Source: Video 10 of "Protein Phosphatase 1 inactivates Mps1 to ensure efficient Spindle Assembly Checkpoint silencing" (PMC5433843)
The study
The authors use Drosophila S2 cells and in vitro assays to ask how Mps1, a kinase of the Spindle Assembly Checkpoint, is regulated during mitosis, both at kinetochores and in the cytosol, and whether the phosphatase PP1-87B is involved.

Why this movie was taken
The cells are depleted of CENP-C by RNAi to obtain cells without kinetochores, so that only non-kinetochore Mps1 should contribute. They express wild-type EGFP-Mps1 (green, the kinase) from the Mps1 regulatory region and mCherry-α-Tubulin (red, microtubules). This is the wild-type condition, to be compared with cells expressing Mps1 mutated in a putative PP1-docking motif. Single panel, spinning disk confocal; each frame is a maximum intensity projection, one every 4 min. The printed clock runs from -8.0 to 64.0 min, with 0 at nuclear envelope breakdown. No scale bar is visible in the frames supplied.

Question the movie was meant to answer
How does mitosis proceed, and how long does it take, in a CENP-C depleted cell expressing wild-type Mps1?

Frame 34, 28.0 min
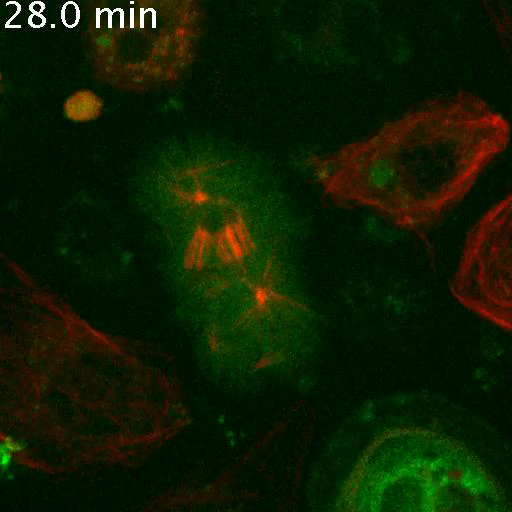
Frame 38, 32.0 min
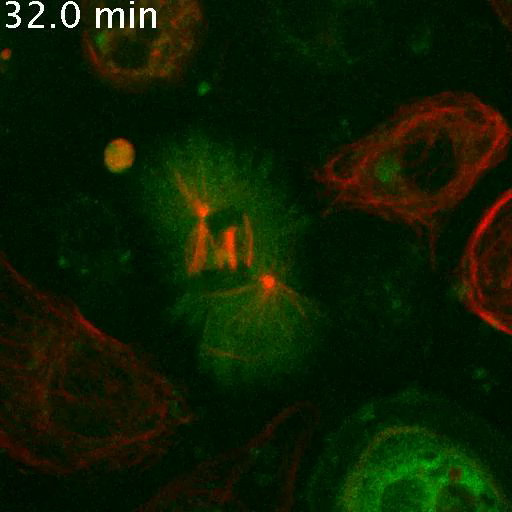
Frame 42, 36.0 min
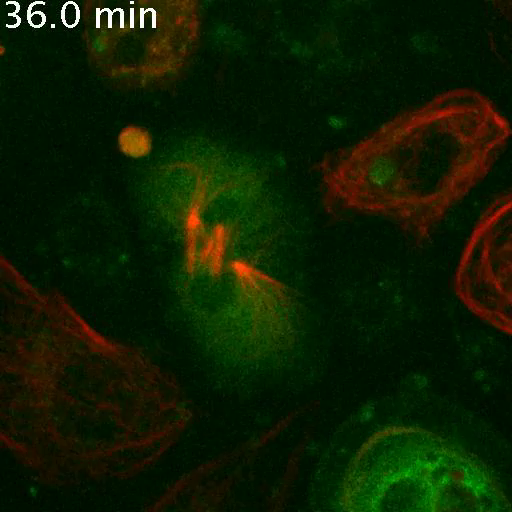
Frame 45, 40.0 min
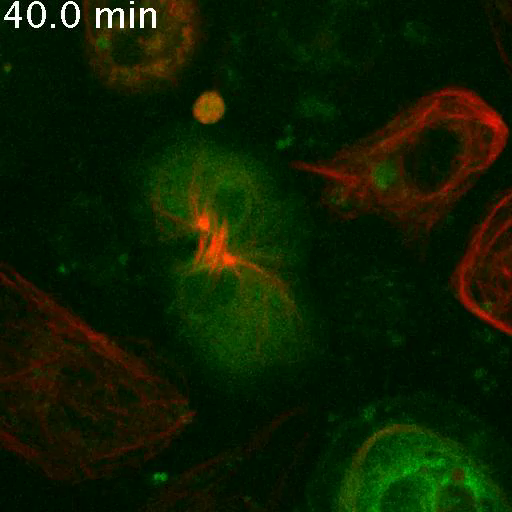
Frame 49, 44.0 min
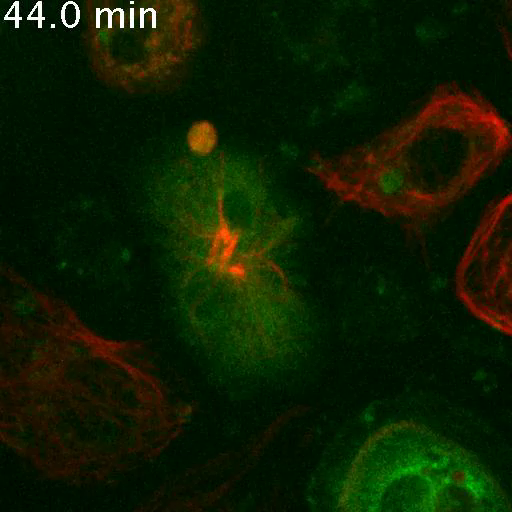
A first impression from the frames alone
Centrosomes converge on the midzone, so each nucleus ends up outside its centrosome. Seen: the centrosome separation shrinks from 28 to 44 min until both sit at the edges of the bars, while the probable nuclei move apart from 32 to 40 min and lie on the outer side. This inverts the usual telophase order of pole, nucleus and midzone. Inference: weak linkage to chromatin leaves the centrosomes free, and they may then be reeled in along bars by minus-end motors or pushed inward by asters spreading along the polar cortex. A tilt of the axis could explain part of it. Centrosome movement toward the midbody is known in some mammalian cells, but both arriving before cleavage completes is striking.

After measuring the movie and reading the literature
Centrosomes swing inward past the re-forming nuclei
After chromosome separation in one fly cell lacking kinetochores, the two centrosomes move back past the newly formed nuclei to the cell centre, and one fly cell with kinetochores from the same study ends up the same way, more slowly, so missing kinetochores are not required.

What is not tested comes first: there is no 3D tracking, no perturbation, no centrosome or DNA marker, and one cell per movie. Cause and mechanism are therefore open.

In a dividing animal cell one expects the order pole, chromosomes, midzone on each side. In this CENP-C depleted S2 cell that order turns inside out. Over 19 real time points the centrosome separation stays at 12.8 um until 28 min, then falls to 10.6, 7.4, 4.8 and 4.2 um at 32, 36, 40 and 44 min (scale from Fig 5C). Meanwhile the dark, probable nuclei move apart, from 6.7 to 10.8 um. At 32 min the upper centrosome is still just outside its nucleus; by 36 min both are inside, having passed beside the nuclei. The observation is confirmed. Tilt is unlikely: stacks cover the whole cell, about 12 um of height difference would be needed, and the nuclei separate in plane.

Two of five other movies show it clearly. In Video 12 (CENP-C and BubR1 depleted) the asters fuse between two nuclei within about 12 min. In Video 7, a cell with kinetochores, the poles close from about 233 to 45 px over 42 min and meet between two nuclei of a binucleate cell. That is 1 of 1 kinetochore-intact cell in which late centrosomes can be resolved, enough to say that kinetochore loss is not required. It is not enough to say how common this is. Video 13 shows partial approach only. In Video 1 the tubulin array lies between Mad1-marked nuclei, but centrosomes are unresolved. Video 11 cannot be scored.

Some measurements go against a single simple process. Video 7 is about three times slower, does not close steadily (96 to 110 px) and buckles first. Both complete repeats end binucleate, so cleavage failure may be a condition. Missing kinetochores may still speed the return; Video 13's incomplete closing does not support that. Video 12 has no visible bars between its asters, so bars are not required, though they might act in the main cell.

I favour asters recentring in a shared cytoplasm at mitotic exit (about 55%, inferred). 

The paper neither describes nor plots this: its panels of this cell end at anaphase onset (Fig 5C), as do those of Video 7 (Fig 4A), and its text has no centrosome wording. The nearest opened paper, PMC2893098, reports centrioles moving along the nuclear envelope toward the bridge in mammalian cells. What remains new is whole asters doing so in S2 cells. A count in many control and depleted cells, split by cleavage success, would settle it.

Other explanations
(1) Missing kinetochore linkage frees the centrosomes. As a required cause, about 5-10%: contradicted by 1 of 1 kinetochore-intact cell. As a contributor to speed or earliness, about 35%: in the main cell the centrosomes sit off the fibre ends before anaphase (20-24 min), and the main cell and Video 12 close faster than Video 7. Frequency and rate in matched cells are untested.
(2) Reeling along the midzone bars by minus-end motors. As the driver in this cell, about 15%: the upper centrosome sits on the end of a bar at 32-40 min. Against it as a requirement: Video 12 converges with no such bars seen between the asters at 20-24 min, 1 cell; the lower centrosome approaches from the side. Untested by perturbation.
(3) Asters pushed inward from the polar cortex: not separable from recentring by pulling with these data; counted inside the wider explanation.
(4) Tilt in the projection, about 3%: stacks cover the whole cell (0.8 um steps), and 12.8 to 4 um by tilt alone needs about 12 um of height difference (inference) while the nuclei separate in plane. No 3D data available to test directly.
(5) Misidentified foci, drift or repeated frames, about 2%: foci trackable 24-40 min, repeats removed, neighbours stay put by eye.

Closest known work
Nearest opened: PMC2893098 (passages). In HeLa, MCF 10A and KP-7.7 cells, centrioles leave the pole during cytokinesis and move along the nuclear envelope, usually toward the intercellular bridge (44-75% of imaged cells move along the envelope); arrival at the bridge is occasional and cell-line dependent; its introduction cites earlier work with 90% of HeLa cells. Same: post-anaphase travel from the polar toward the inner side of the nucleus. Different: mammalian cells, separated single centrioles, after furrowing. Left as new: both whole asters meeting between the nuclei in Drosophila S2 cells, within 12-16 min of late anaphase in this cell.
PMC1894651 (passages): Polo::GFP in dividing S2 cells with centrosomes marked; passages read do not describe convergence; its movies were not seen.
PMC3080273 (search result only): anaphase B in S2 cells, not opened, so it could contain related data.
PMC554097 (search result only): cells failing division have two nuclei and two centrosomes. Centrosome pairing in binucleate cells is recalled knowledge, not tested here.

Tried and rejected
Repeated or spliced frames (clean 4 min steps). Projection tilt as sole cause. Central bars as a requirement (Video 12). CENP-C depletion as a requirement (Video 7). Video 11 as a test: no discrete centrosomes in telophase, only bundles shrinking between nuclei. Red values near 250 are close to saturation, so no intensity claim is made. Literature searches on the S2 telophase case found no direct report, in the open part of PMC only. Not possible here: 3D tracking, frequency counts, matched frame rates, motor depletion.

